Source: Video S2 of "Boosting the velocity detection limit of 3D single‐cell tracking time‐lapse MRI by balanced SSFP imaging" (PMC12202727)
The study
The authors test a balanced steady-state free precession (bSSFP) MRI sequence for time-lapse imaging of single iron-labelled immune cells, in rotating phantoms with iron particles and in living mouse brains.

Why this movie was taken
It is the in vivo example for the 2D Cartesian version of the sequence. A female BALB/c mouse received iron-oxide nanoparticles by tail vein to label cells in the body; the brain was scanned 24 h later at 9.4 T under isoflurane, with the head fixed. It is a single panel: one 300 µm thick brain slice, in-plane resolution 59 µm, greyscale MR signal with no fluorescence. Iron lowers the signal locally, so a labelled cell is expected as a small dark spot; vessels can also look dark, and bSSFP can produce dark off-resonance bands. Red arrowheads are the authors' marks for cells. 20 frames, one per about 1 min 42 s; printed clock (h:min:s) 00:00:00 to 00:32:18. Scale bar 2 mm.

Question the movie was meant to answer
Can single iron-labelled cells be seen in the living brain with this sequence, and what do they do, if anything, from frame to frame?

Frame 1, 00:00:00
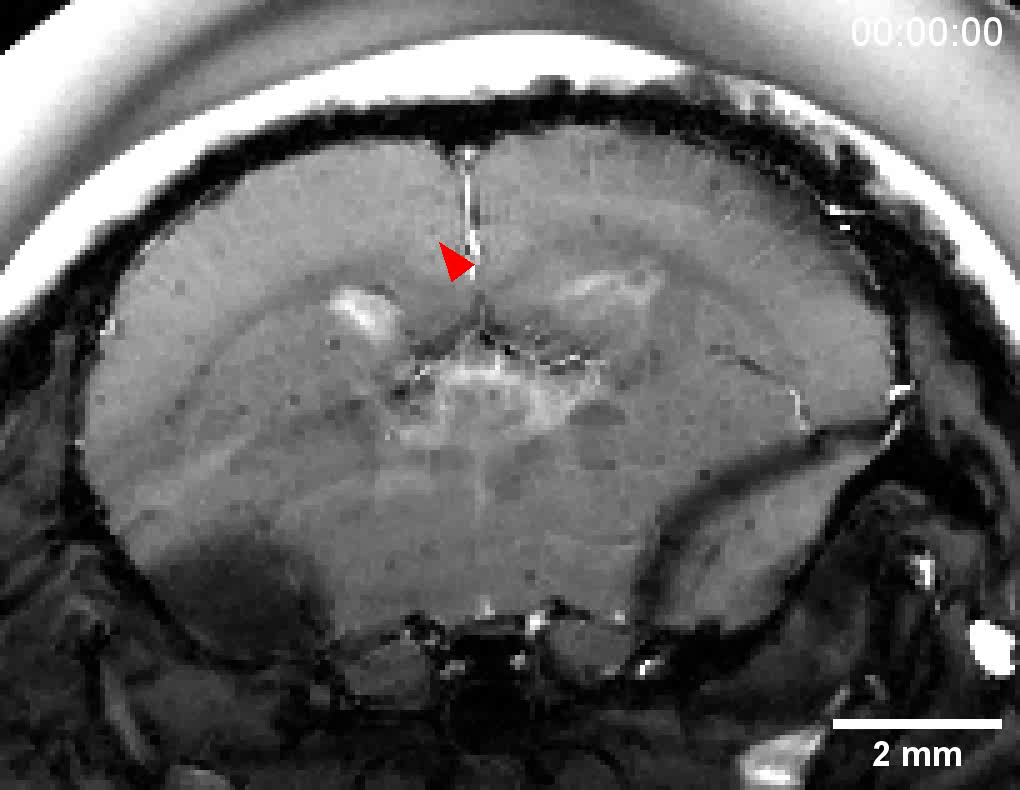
The system is the vascular and immune traffic of a living mouse brain, in a coronal slice through cortex, the white matter beneath it and the deep grey matter. Iron particles injected into a vein are known from other work to be taken up by phagocytes, especially blood monocytes. Some monocytes patrol by crawling along the vessel wall instead of being swept along in the flow. The particles distort the magnetic field well beyond the cell, so one loaded cell can darken a whole voxel. A crawling cell need not stop to be seen: in related scans, cells slower than about 1 µm/s stay detectable [PMC6015069], and in the authors' rotating phantom, iron particles moving at up to 140 µm/min keep most of their contrast. Free-flowing cells should be missed. The movie asks which spots persist, move, appear or vanish.

At 24 h after injection, small isolated dark spots are scattered through cortex and deep tissue, including a distinct one in the lateral cortex of the close-up. They could be resting or slow labelled cells, but small vessels cut end-on could look the same; the elongated dark segment deeper in that hemisphere is more likely a vessel. The arrowhead marks a candidate in medial cortex beside the midline fissure, with little contrast here. The broad dark areas at the brain base are probably off-resonance effects. One frame cannot show movement.

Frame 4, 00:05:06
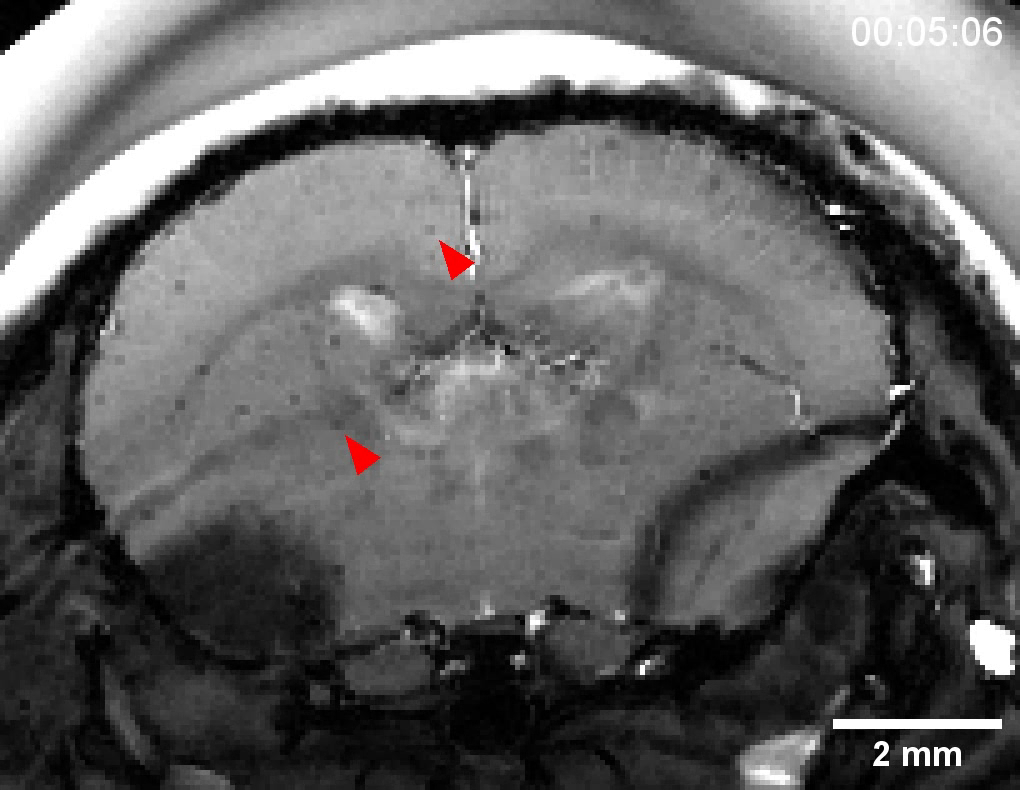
Labelled cells in this brain are probably held at the vessel wall at some sites while others come and go. The medial cortical candidate darkens from barely visible at the start to a clear spot at 00:01:42 to 00:05:06 without moving, as expected of an adherent cell. A second candidate becomes visible in deep grey matter at 00:01:42 and holds its site through 00:05:06. It may have newly adhered there, but it lies in a shadow band that shifts at the same time, so its arrival is uncertain.

An unmarked dark spot near the base of the brain, about half a millimetre from the midline, is present at 00:00:00 and 00:01:42 and gone by 00:03:24, while the tissue around it keeps its brightness. That would fit a cell released into the flow or leaving the slice, although faint bands cross this region.

Staying put does not prove arrest. In other work, patrolling monocytes crawl at roughly 9 to 17 µm per minute in small vessels [PMC5742122], so one could travel for several minutes without leaving a 59 µm voxel.

In the close-up, the lateral cortical spot and the elongated dark segment hold position. The segment's stability supports a vessel, while the spot could be a resting cell or a vessel cut end-on.

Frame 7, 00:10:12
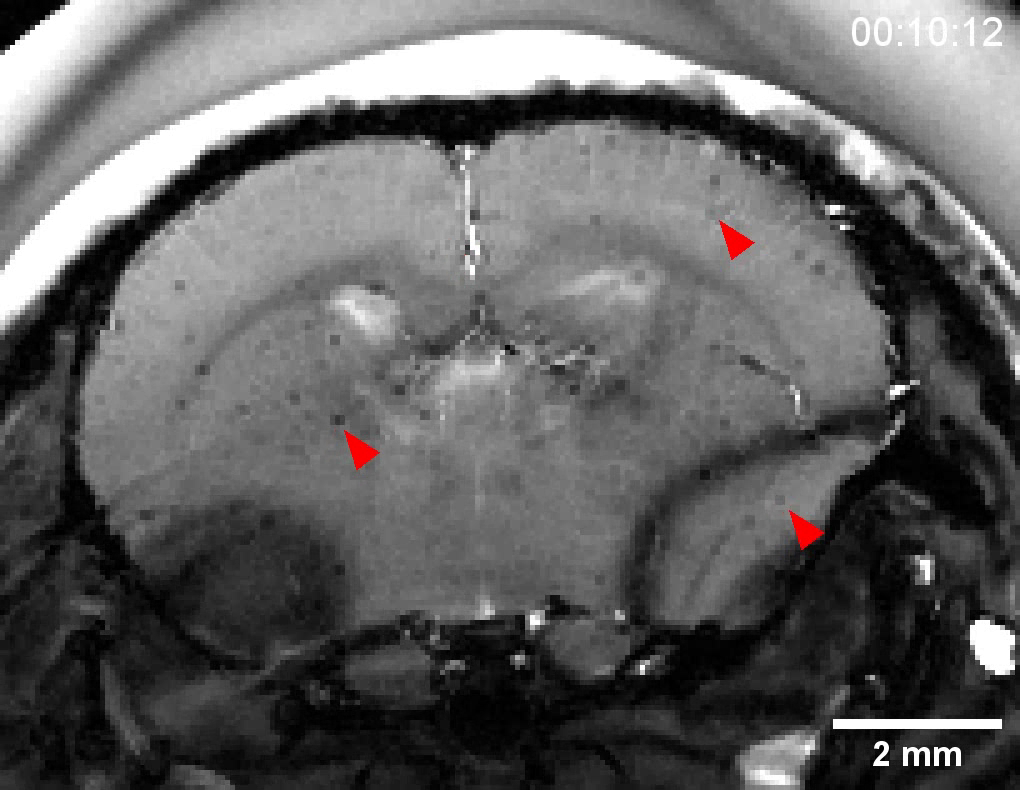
Labelled cells in this brain are turning over, and one is seen crawling. The medial cortical spot, clear at 00:05:06, is gone at 00:06:48 and does not return by 00:10:12. The tissue there is bright, steady and far from the off-resonance bands, so the cell itself probably left, by detaching into the blood or crawling out of the 300 µm slice. This is the cleanest loss so far.

A candidate is marked in the ventrolateral brain from 00:06:48. It is lost in the edge of a band at first, then stands out faintly at 00:08:30 and 00:10:12, one voxel more lateral and one more ventral in the second frame. That is about 80 µm in 1.7 min, or 40 to 50 µm/min: faster than the roughly 12 µm/min reported for patrolling in microvessels and nearer the 36 µm/min reported in arteries [PMC5742122], yet far slower than blood flow. A single step of a faint spot gives only a rough rate.

The deep grey candidate is now a distinct dark spot, about half a voxel from its earlier site, which fits an adherent or slowly crawling cell. Part of its gain in contrast may come from the band shifting off it.

Another candidate is marked in dorsal cortex at 00:10:12, still too faint to confirm; the darker spot just above it was there already. Many unmarked spots stay fixed, as resting cells or small vessels would.

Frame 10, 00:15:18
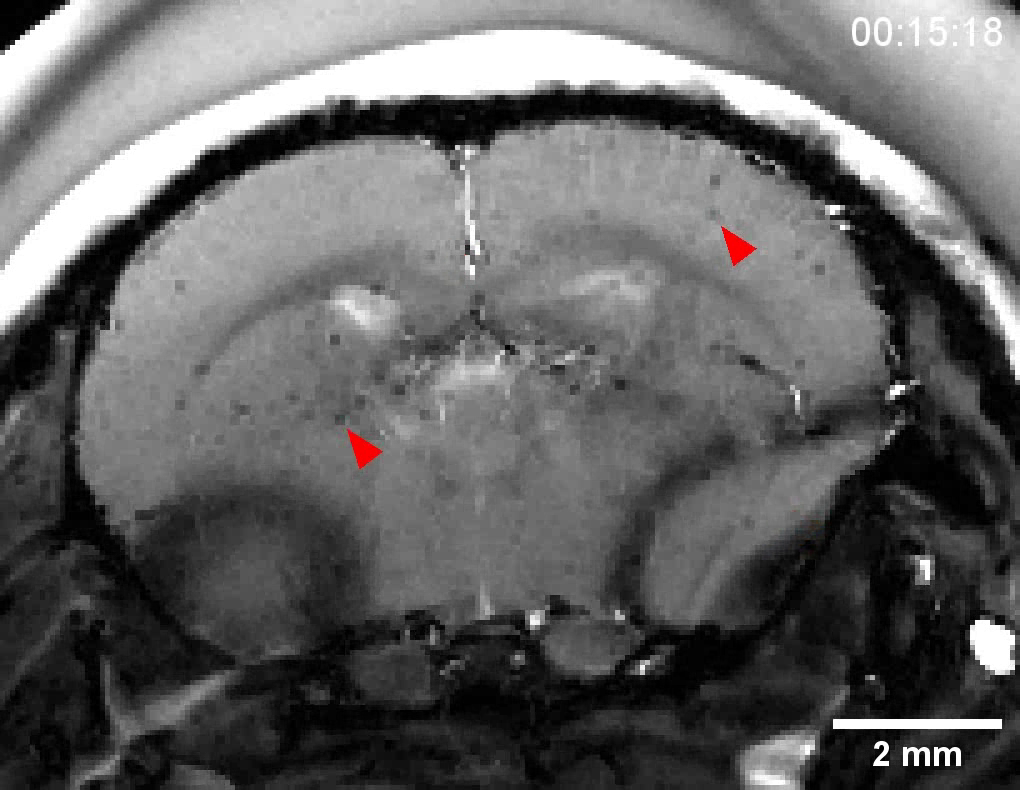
One labelled cell probably leaves the ventrolateral brain, while another crawls through the deep grey matter. The faint ventrolateral spot is gone by 00:11:54, within one frame of its last marking, although an unmarked neighbour a few voxels away persists. Such an abrupt loss would fit a crawling cell that detached into the flow, but leaving the 300 µm slice would look the same.

The deep grey spot moves about 50 µm dorsally and toward the midline between 00:10:12 and 00:15:18, while fixed spots nearby shift much less. That is about 10 µm/min, as reported for monocytes patrolling small vessels elsewhere [PMC5742122], so this cell is probably crawling along a vessel wall and not simply adhering. The step is still under one voxel.

The dorsal cortical candidate, too faint earlier, darkens into a recognisable spot. The cell keeps its site to within about 10 µm through 00:15:18; the arrowhead shifts slightly, but the spot does not follow it. A gain in contrast at a fixed site fits a cell arriving from the flow, or from outside the slice, and adhering.

An unmarked spot within the ventrolateral off-resonance band weakens by 00:13:36 as the band shifts but remains detectable, so that change is one of contrast, not departure.

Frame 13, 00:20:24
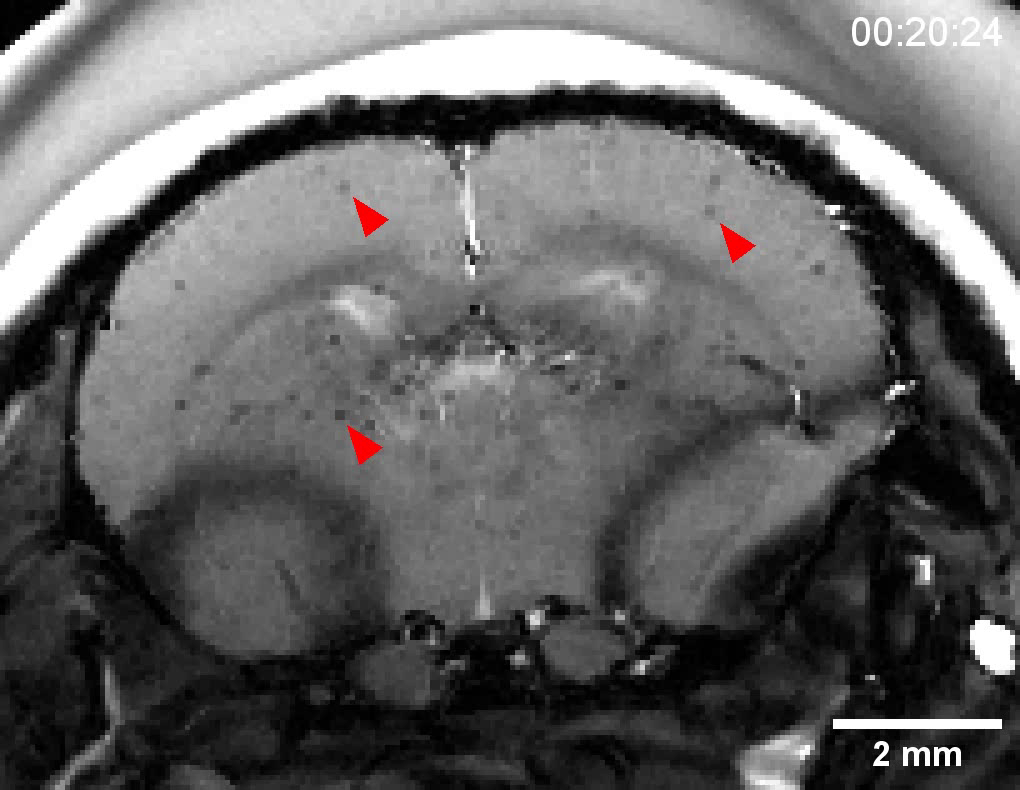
A labelled cell has probably just come to rest in the dorsal cortex of the hemisphere opposite the earlier cortical candidate. A dark spot appears there at 00:17:00, where the tissue was unmarked at 00:15:18: the local signal falls by about a fifth in a single frame, and the spot holds its site through 00:20:24. Such a sudden start followed by a stay of minutes fits a monocyte captured from the flow onto a vessel wall, though a cell crawling in from outside the slice or stalling in a capillary would look the same. The site is far from the off-resonance bands, so field drift is a less likely cause.

Another cell probably leaves. The unmarked ventrolateral spot that had kept its place from the first frame is still clear at 00:18:42 and gone at 00:20:24, with no change in the brightness of the tissue around it. Detachment or exit from the slice would explain this, although a band edge is moving nearby.

The earlier cortical cell, fixed until 00:15:18, now shifts about 50 µm toward the midline while the darker spot above it stays put, at roughly 10 µm/min, which suggests an adherent cell starting to crawl. The deep grey cell continues about 40 µm, mostly dorsally.

The thin dark line emerging in the ventrolateral brain is probably a vessel unmasked as the band shifts, not cell arrival.

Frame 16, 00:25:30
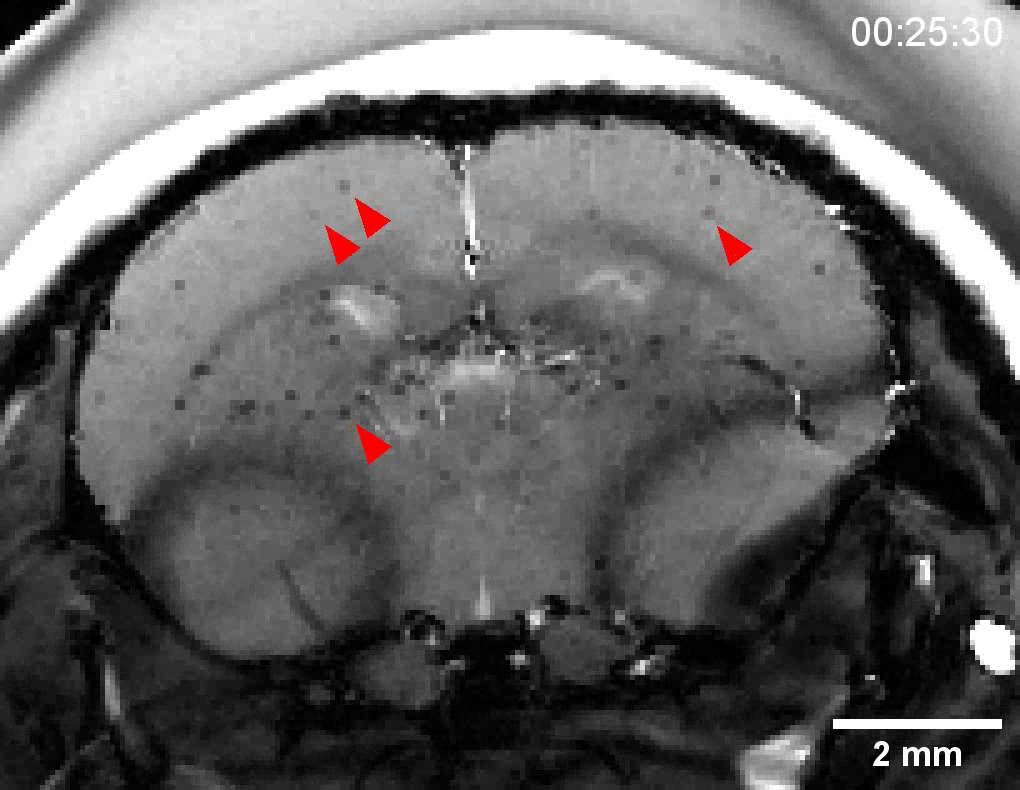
The labelled cell in the deep grey matter keeps crawling, now mainly toward the midline. Its spot shifts nearly one voxel, about 50 µm, over 5 min, while spots around it move much less. That is roughly 10 µm/min, in the range known for patrolling monocytes, and it continues the dorsomedial path followed since 00:10:12.

The cell that appeared in dorsal cortex at 00:17:00 is still there after 8.5 min, which supports firm arrest over brief slowing. At 00:25:30 a second spot appears about 0.5 mm away, deeper and more lateral. It is faint, about 10% below its surroundings, but nothing was there in the frame before. Because the first spot remains, this would be a separate cell, perhaps newly captured from the blood. The opposite cortical cell, which had crawled toward the midline, moves less than a voxel and has probably paused.

In the lateral deep grey matter, an unmarked spot darkens sharply at 00:22:06 beside one already present and stays. This could be another arrival, but spots beside the ventricle and in deep grey matter sharpen over the same minutes while the tissue around them dims. Such a regional gain suggests off-resonance drift strengthening the contrast of existing cells or vessels, not mass arrival.

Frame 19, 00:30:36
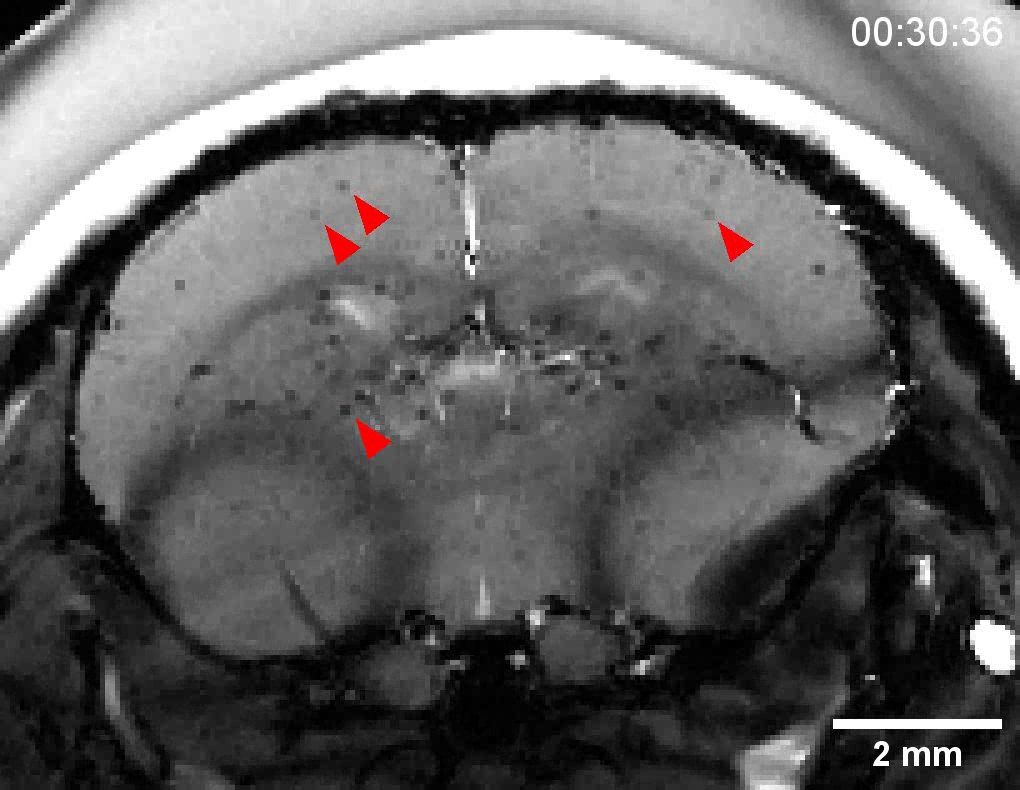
The labelled cells in this slice mostly stay where they are, and the deep grey cell goes on crawling slowly. Its spot moves another 35 µm or so between 00:25:30 and 00:30:36, now mainly dorsally, at about 7 µm/min. This is slightly slower than before and less than a voxel, but it continues a path that has lasted 20 min. A cell swept by flow would not move so slowly, and a fixed vessel would not move relative to its neighbours.

The second dorsal cortical candidate holds its site for 5 min and is slightly darker at 00:30:36. Its neighbour also remains, which supports two separate arrested cells. The opposite cortical cell stays put, though fainter; it may be partly leaving the slice, but lower contrast alone cannot show that.

Around the elongated dark segment no spot clearly departs. A small spot beside its lateral end loses contrast at 00:30:36 yet keeps a dark centre at the same site, while the off-resonance band creeps dorsally and the tissue there dims. Contrast that rises or falls with the band is not evidence of a cell arriving or detaching.

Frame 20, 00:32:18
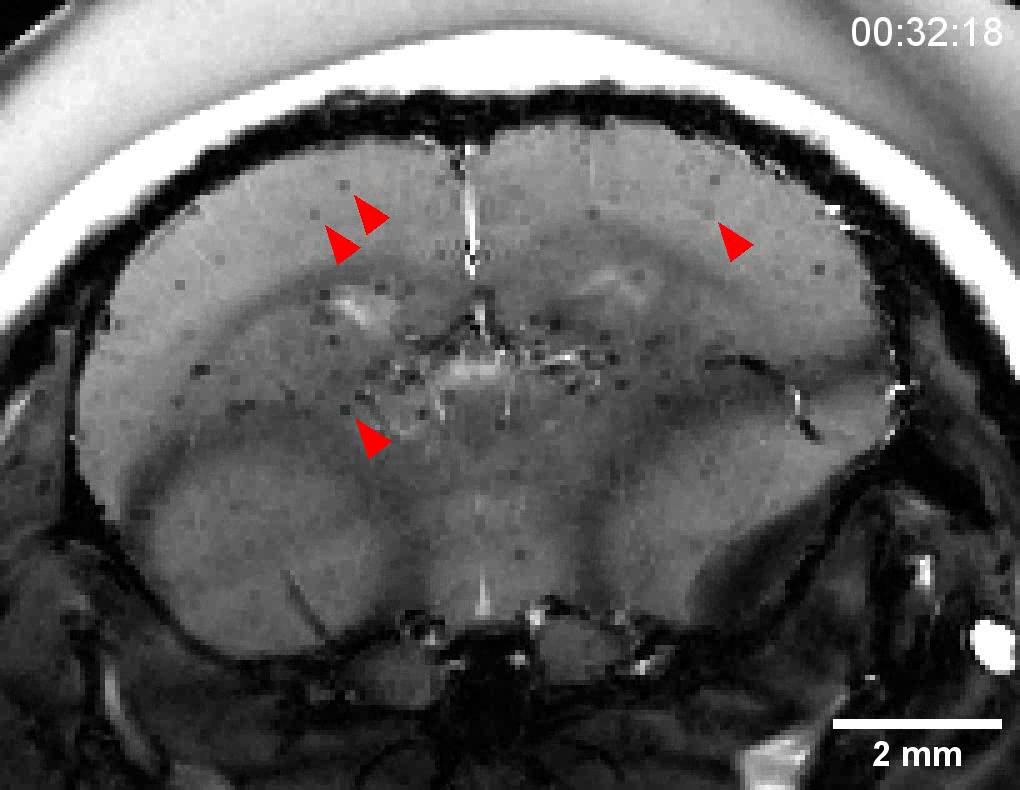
The four marked labelled cells hold their sites in this last step, after very different histories. The first dorsal cortical cell has now stayed over 15 min and its neighbour nearly 7, the neighbour darkening further, which supports lasting adhesion. The deep grey cell barely moves between these two frames, but it now sits almost three voxels dorsomedial of its place at 00:10:12. That is about 175 µm in 22 min, or 8 µm/min, and nearby spots shifted much less, so slow crawling is the best reading, perhaps now pausing.

A spot in the ventral brain, about 0.4 mm from the midline and probably in the hypothalamus, darkens sharply at 00:32:18. A faint shadow had been at the same place since about 00:27:12, so a cell may already have been there and come to rest or moved more fully into the slice. The off-resonance bands on either side also shift, and this is the last frame, so its persistence cannot be tested.

Over the movie, the evidence favours mostly resting cells with occasional turnover and a few slow crawlers. In unlabelled mice scanned with a related gradient-echo method, false spots lasted only one frame [PMC6015069], but without a pre-injection scan of this mouse or iron histology some fixed spots could still be vessels.

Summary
Iron particles injected into blood are known to be taken up by phagocytes, including monocytes. Some monocytes crawl along or adhere to vessel walls, while others travel in the flow. Resting and slowly moving cells should leave a spot in a roughly 100 s frame; free-flowing cells should not.

In this brain, most spots stay in place, as resting cells or small vessels would. The medial cortical cell is clear until 00:05:06 and gone at 00:06:48. A ventrolateral spot, marked from 00:06:48, steps about 80 µm between 00:08:30 and 00:10:12 and is gone by 00:11:54, so that cell probably crawled and then detached or left the slice. An unmarked spot near it, fixed since the start, vanishes between 00:18:42 and 00:20:24. A dorsal cortical cell appears at 00:17:00 and stays to the end, which suggests arrest at the vessel wall. A second, 0.5 mm away, appears at 00:25:30 and also stays. The deep grey cell, visible from 00:01:42, creeps dorsomedially by almost three voxels. The opposite cortical cell sits still, shifts about 50 µm toward the midline between 00:15:18 and 00:20:24, then stops. Drifting off-resonance bands make some gains and losses uncertain.

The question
Largely answered. The sequence shows small isolated spots in living brain that hold, appear, vanish or shift, as expected of labelled cells. The strongest cases lie in cortex far from the bands: the spot absent at 00:15:18, present at 00:17:00 and kept through 00:32:18, and the medial spot lost between 00:05:06 and 00:06:48. The deep grey spot gives the best evidence of crawling, about 175 µm between 00:10:12 and 00:32:18, or 8 µm/min, while nearby spots shift much less. The ventrolateral spot suggests faster crawling, 40 to 50 µm/min, but from one step. The movie cannot prove that each spot is one cell, identify its type, or show whether it lies inside a vessel.

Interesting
1. The deep grey cell probably crawls for at least 20 min. Its steps are each under a voxel but add up in one dorsomedial direction, at a rate close to the 9 µm/min reported for patrolling in kidney venules [PMC5742122]. Moderate confidence, because local drift of up to 45 µm could contribute. Registration to many fixed spots and two-photon imaging of labelled monocytes would test it.

2. Patrolling cells may alternate between adhesion and crawling. The cortical cell marked from 00:10:12 holds its site for 5 min, moves about 50 µm toward the midline by 00:20:24 while its neighbour stays fixed, then holds again. Low to moderate confidence, because the move is about one voxel. Tracking many such cells, with and without blocking the LFA-1 integrin, would test it.

3. Venous blood may lose oxygen under anaesthesia. The elongated dark segment, probably a vessel, roughly doubles in visible length, from about 0.6 to 1.2 mm, and deoxyhaemoglobin lowers signal. Low confidence, because the tissue around it also dims by about 30% and many deep spots darken with it, which favours off-resonance drift. An oxygen challenge with blood-gas monitoring and field mapping in an unlabelled mouse would separate them.

